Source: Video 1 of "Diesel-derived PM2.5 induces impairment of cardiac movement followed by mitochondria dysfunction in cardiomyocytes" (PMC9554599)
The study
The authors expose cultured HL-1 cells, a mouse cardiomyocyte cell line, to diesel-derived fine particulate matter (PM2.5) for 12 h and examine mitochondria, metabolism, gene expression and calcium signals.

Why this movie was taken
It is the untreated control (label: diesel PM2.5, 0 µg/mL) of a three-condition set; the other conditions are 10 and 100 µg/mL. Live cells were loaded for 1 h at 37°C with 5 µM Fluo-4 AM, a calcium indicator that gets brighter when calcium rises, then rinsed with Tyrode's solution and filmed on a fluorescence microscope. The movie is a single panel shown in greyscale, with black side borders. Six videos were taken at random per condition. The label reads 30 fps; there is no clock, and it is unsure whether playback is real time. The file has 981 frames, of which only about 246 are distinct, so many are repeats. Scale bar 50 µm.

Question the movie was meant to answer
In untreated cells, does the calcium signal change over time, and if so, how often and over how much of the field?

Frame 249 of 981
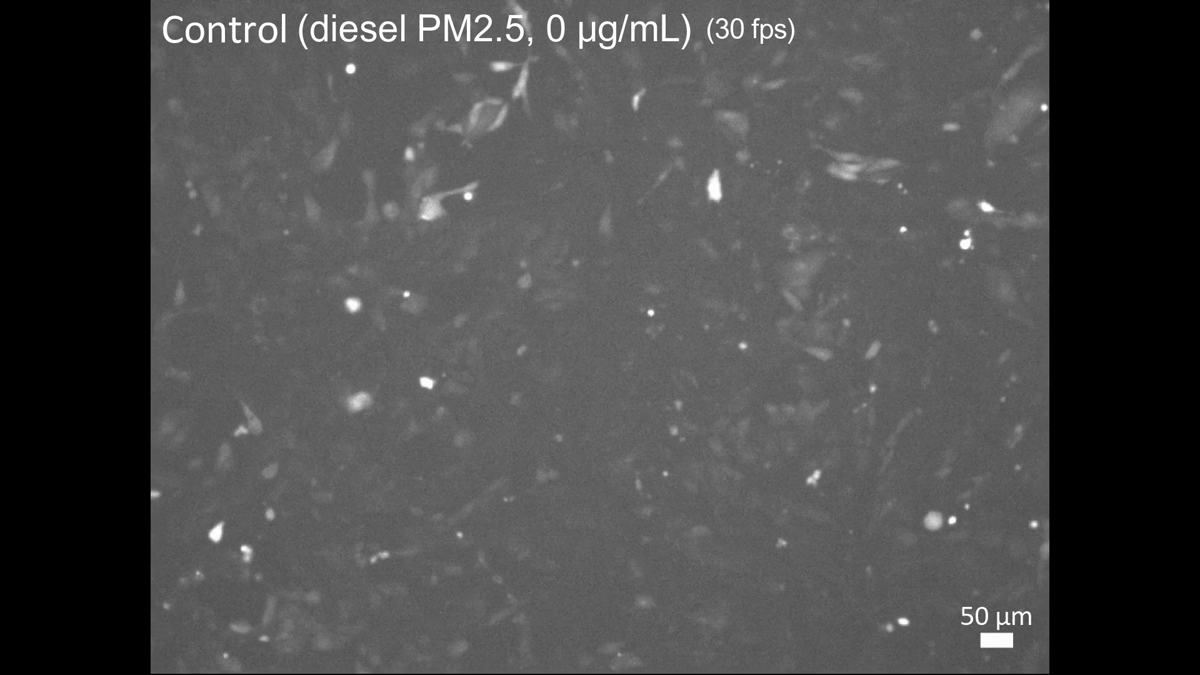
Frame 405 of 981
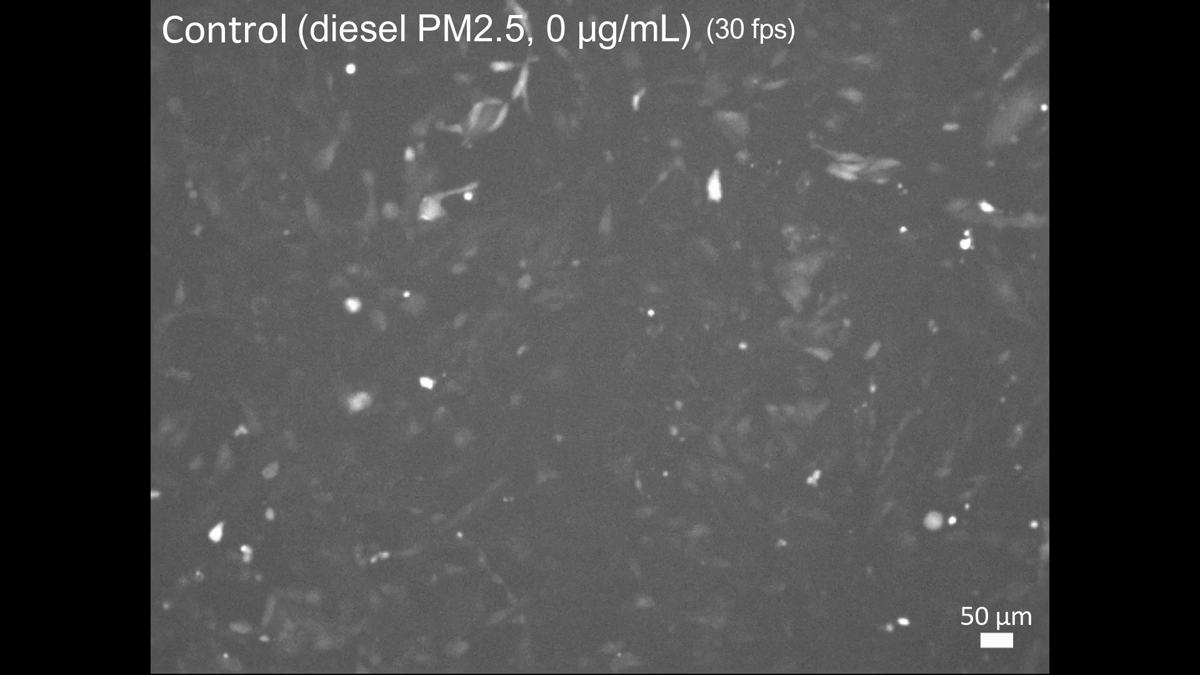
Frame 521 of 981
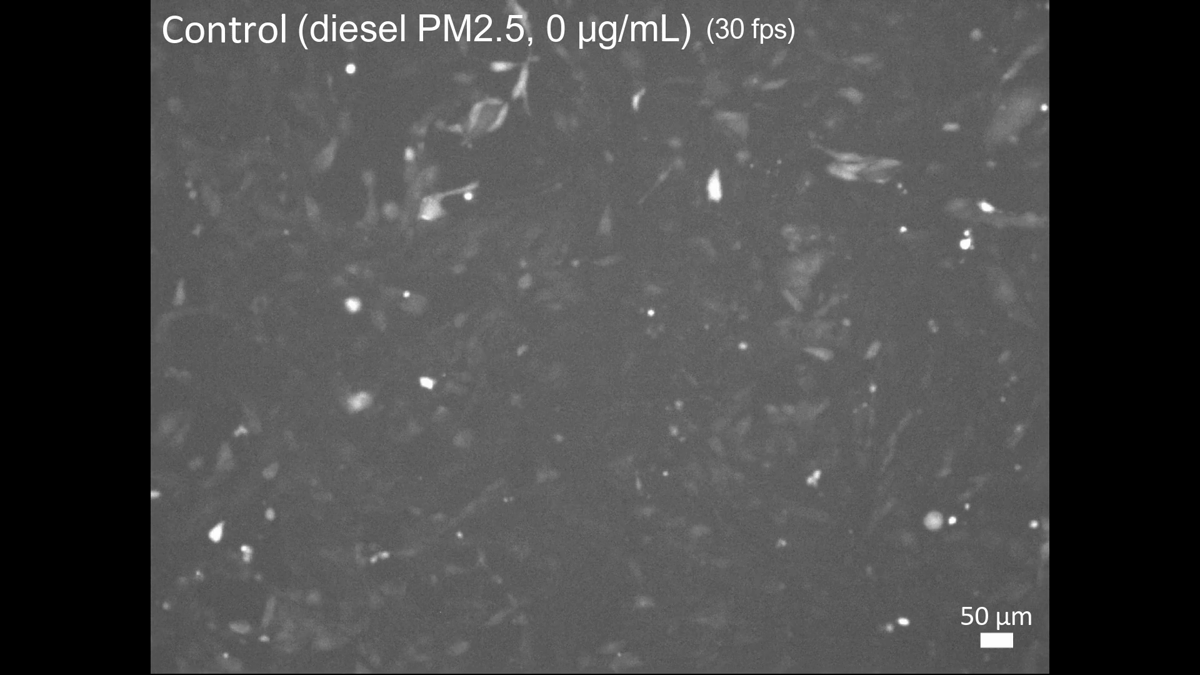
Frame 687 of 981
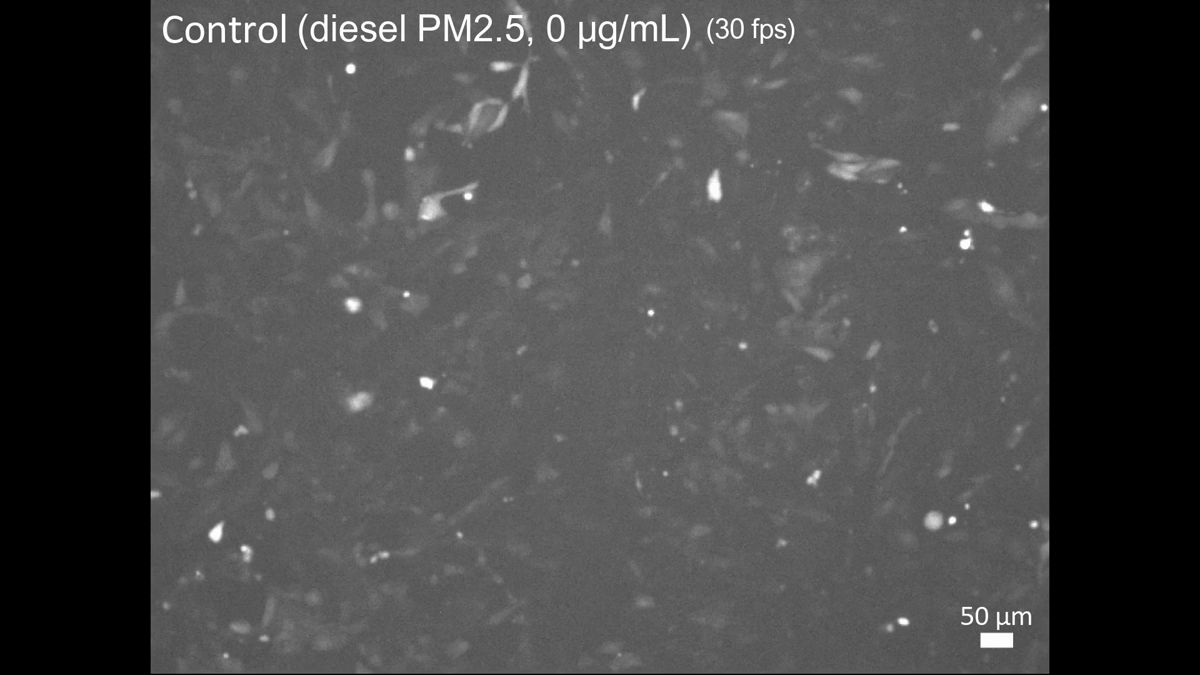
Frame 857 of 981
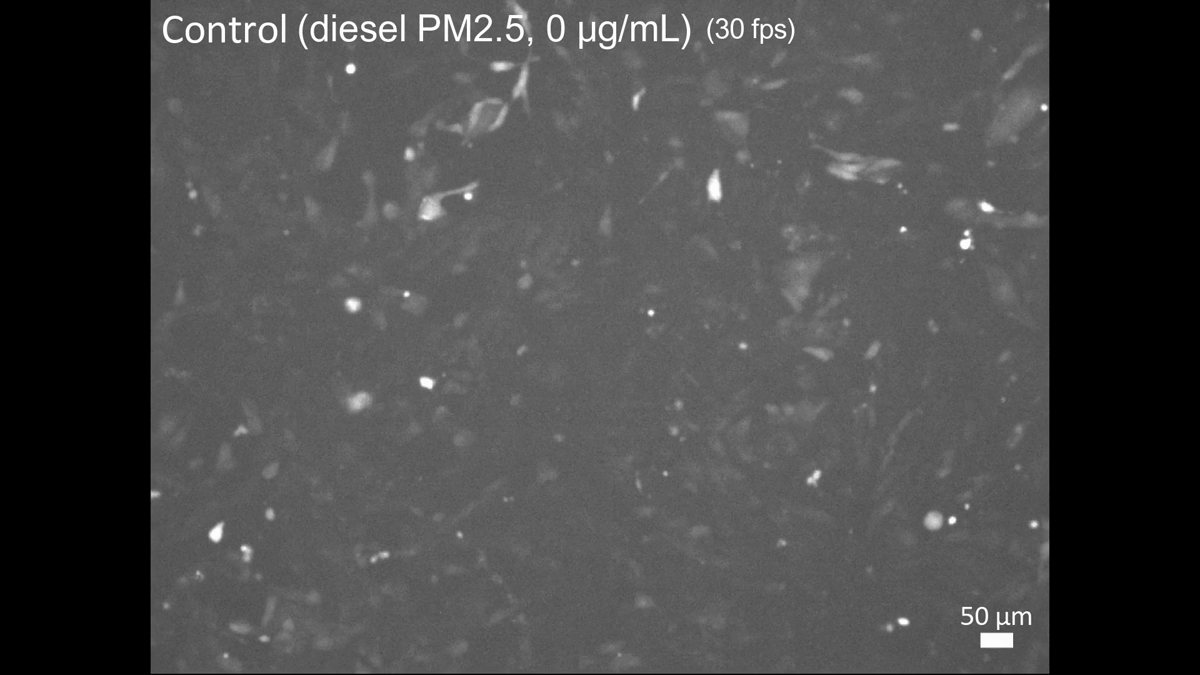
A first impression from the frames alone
The two rhythms repeat a near-locked cycle, with about 6 patch beats per 5 main beats or 5 per 4. The early, reversed patch beats recur in an ordered way. From main beat ~443 to ~665 the main group fires 4 times while the patch fires 5 times (about 500, 545, 601, 646, 678, counted after 450). From ~665 to ~942 the main group fires 5 times and the patch 6 (about 727, 773, 824, 877, 919, 955). In each cycle the patch starts close to the main beat, gains on it, and is then pulled back. A patch beat near 174, only about 42 frames after the previous one and just after a main beat, may be an earlier reset and would make the preceding cycle 6:5 too, but its reversed order was not established. This resembles parasystole between two weakly coupled pacemakers, and shows that a culture-wide beat rate would hide structure. The counts come from the frames and notes; parasystole is an interpretation.

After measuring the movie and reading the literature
Two heartbeat rhythms nudge each other in one dish
In one untreated dish of heart-muscle cells, an upper-left patch beats about 20% faster than the rest; the two rhythms slide past each other instead of locking, but on 3 of 21 patch beats the wave clearly ran backwards through the patch, and the centre of the dish fired sooner on all 9 beats in which the patch had just fired.

What is missing comes first. Nothing here cuts the contact between regions, no other untreated movie is available, and reset of the patch's own pacemaker, which the original finding implies, was tested and not supported (left-edge intervals against phase, p=0.21-0.26; residuals p=0.36).

HL-1 cells beat on their own, and this untreated field does not beat as one. A patch in the upper left fires 21 times while the main group fires 17 times, a ratio of 1.21. The first reader's beats and counts are right: three laps of 6:5, 5:4 and 6:5, with a weak beat near frame 415 included.

The ratio is unremarkable. Two unlinked clocks at these rates lap every 5.85 patch beats, and shuffled intervals give equally regular laps in 16-37% of runs. Phase slides through the whole cycle. "Near-locked" should be dropped.

A link between the rhythms is better supported. On 17 of 21 patch beats the wave starts at the left edge and moves inward; on 3 of 21 (449, 677, 952) it clearly runs the other way, and one beat (174) is nearly flat. The three reversed beats come just after the centre wave and end the three shortest inner intervals. The likely reading is that the slower wave captured the inner patch.

A second effect is new. On 9 of 9 beats where the patch had fired 4-17 frames earlier, the centre and lower left followed the right side by 1.7-4.7 frames; on the other 8 it took 6.7-11.7. It holds away from the patch, and two comparison groups did not change. With the window re-optimised, 3 of 1500 shuffles match. Against this, the delays cycle over about 5 beats, and a cyclic-shift test can say no better than 1 in 17. Influence running only from centre to patch therefore remains possible.

Videos 2 and 3, both treated, also hold separate rhythms (2 of 2), but no convincing interaction (0 of 2). The interaction is thus one event series in one movie.

The paper plots one rate per condition and active area (Figure 6); the text and supplement read mention no regional rhythms. This control's patch is as fast as the 10 µg/mL mean if playback is real time, so region choice could matter. The nearest work is modulated parasystole modelled from stimulated human heart-cell spheroids (PMC12900431). This is a new case of a known kind. A longer recording with a gap-junction blocker should abolish the reversed beats and the delay split if electrical contact is the cause.

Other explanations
R1. Two uncoupled clocks; 6:5 is just the rate ratio. Explains the counts, not the reversed waves, inner-interval dependence or delay split. About 8% as the full account; very likely for the ratios.

R2. True n:m locking with reset of the patch pacemaker. For: inner-interval dependence. Against: full-cycle drift, no significant left-edge dependence, laps of both 5:4 and 6:5. About 10%.

R3. Conduction from right to centre varies by itself with a ~5-beat cycle, and late centre waves enter the patch: one-way influence. For: delay jump lies at the right/centre border; cyclic-shift floor 1 of 17. Against: previous delay explains R2 0.05, patch lead 0.83. About 20% as the account of the delay split; centre-to-patch capture would remain.

R4. Artefact (repeated frames, bleaching, flicker, tile mixing). Repeats are global and cannot give 21 and 17 beats in one file; slow decline and common background were removed; separate patch cells agree; the delay split holds away from the patch. Under 3%. Border tiles showing both rhythms may be overlapping cells and are not used.

R5. Mechanical contact rather than electrical: not testable.

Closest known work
Nearest, opened by passages: PMC12900431, phase response of hiPSC-cardiomyocyte spheroids and modulated parasystole models with N:M entrainment and conduction delay. Same: a cardiac oscillator competing with another rhythm, advanced at some phases. Differs: imposed stimulation and patient ECGs. Left as new: two spontaneous regions in one HL-1 sheet, with reversed waves and a phase-dependent delay in the surrounding tissue.

PMC8886216 (passages): maps heterogeneous rhythms in neonatal rat monolayers; no phase relation between regions seen.
PMC4452796 (passages): multiple activation sites and interacting pacemakers in rat monolayers, linked to Cx43; no two-rhythm analysis seen.
PMC3938655 (passages): HL-1 clones differ in contractility, and carbenoxolone slows or blocks conduction; no competing rhythms seen.
PMC517946 (abstract only, a check, not opened): asynchronous rat myocytes synchronise after joining.

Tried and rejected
- Near-locked 6:5 / 5:4 as a special ratio: rejected.
- Reset of the patch pacemaker: not supported at the left-edge cells.
- Beat 174 as a full reversal: only near flat (slope -0.02).
- Self-alternating centre delay: previous delay predicts little, but a ~5-beat cycle cannot be excluded.
- Patch wave simply travelling on into the centre: not shown; the delay jump lies at the right/centre border.
- Border tiles with both rhythms: possibly overlapping cells, not counted. The "near patch" tiles of a check may also mix signals, so areas away from the patch were re-measured.
- Same interaction in Videos 2 and 3: none convincing in 22 tests.
- First onset pass missed the beat near 415.

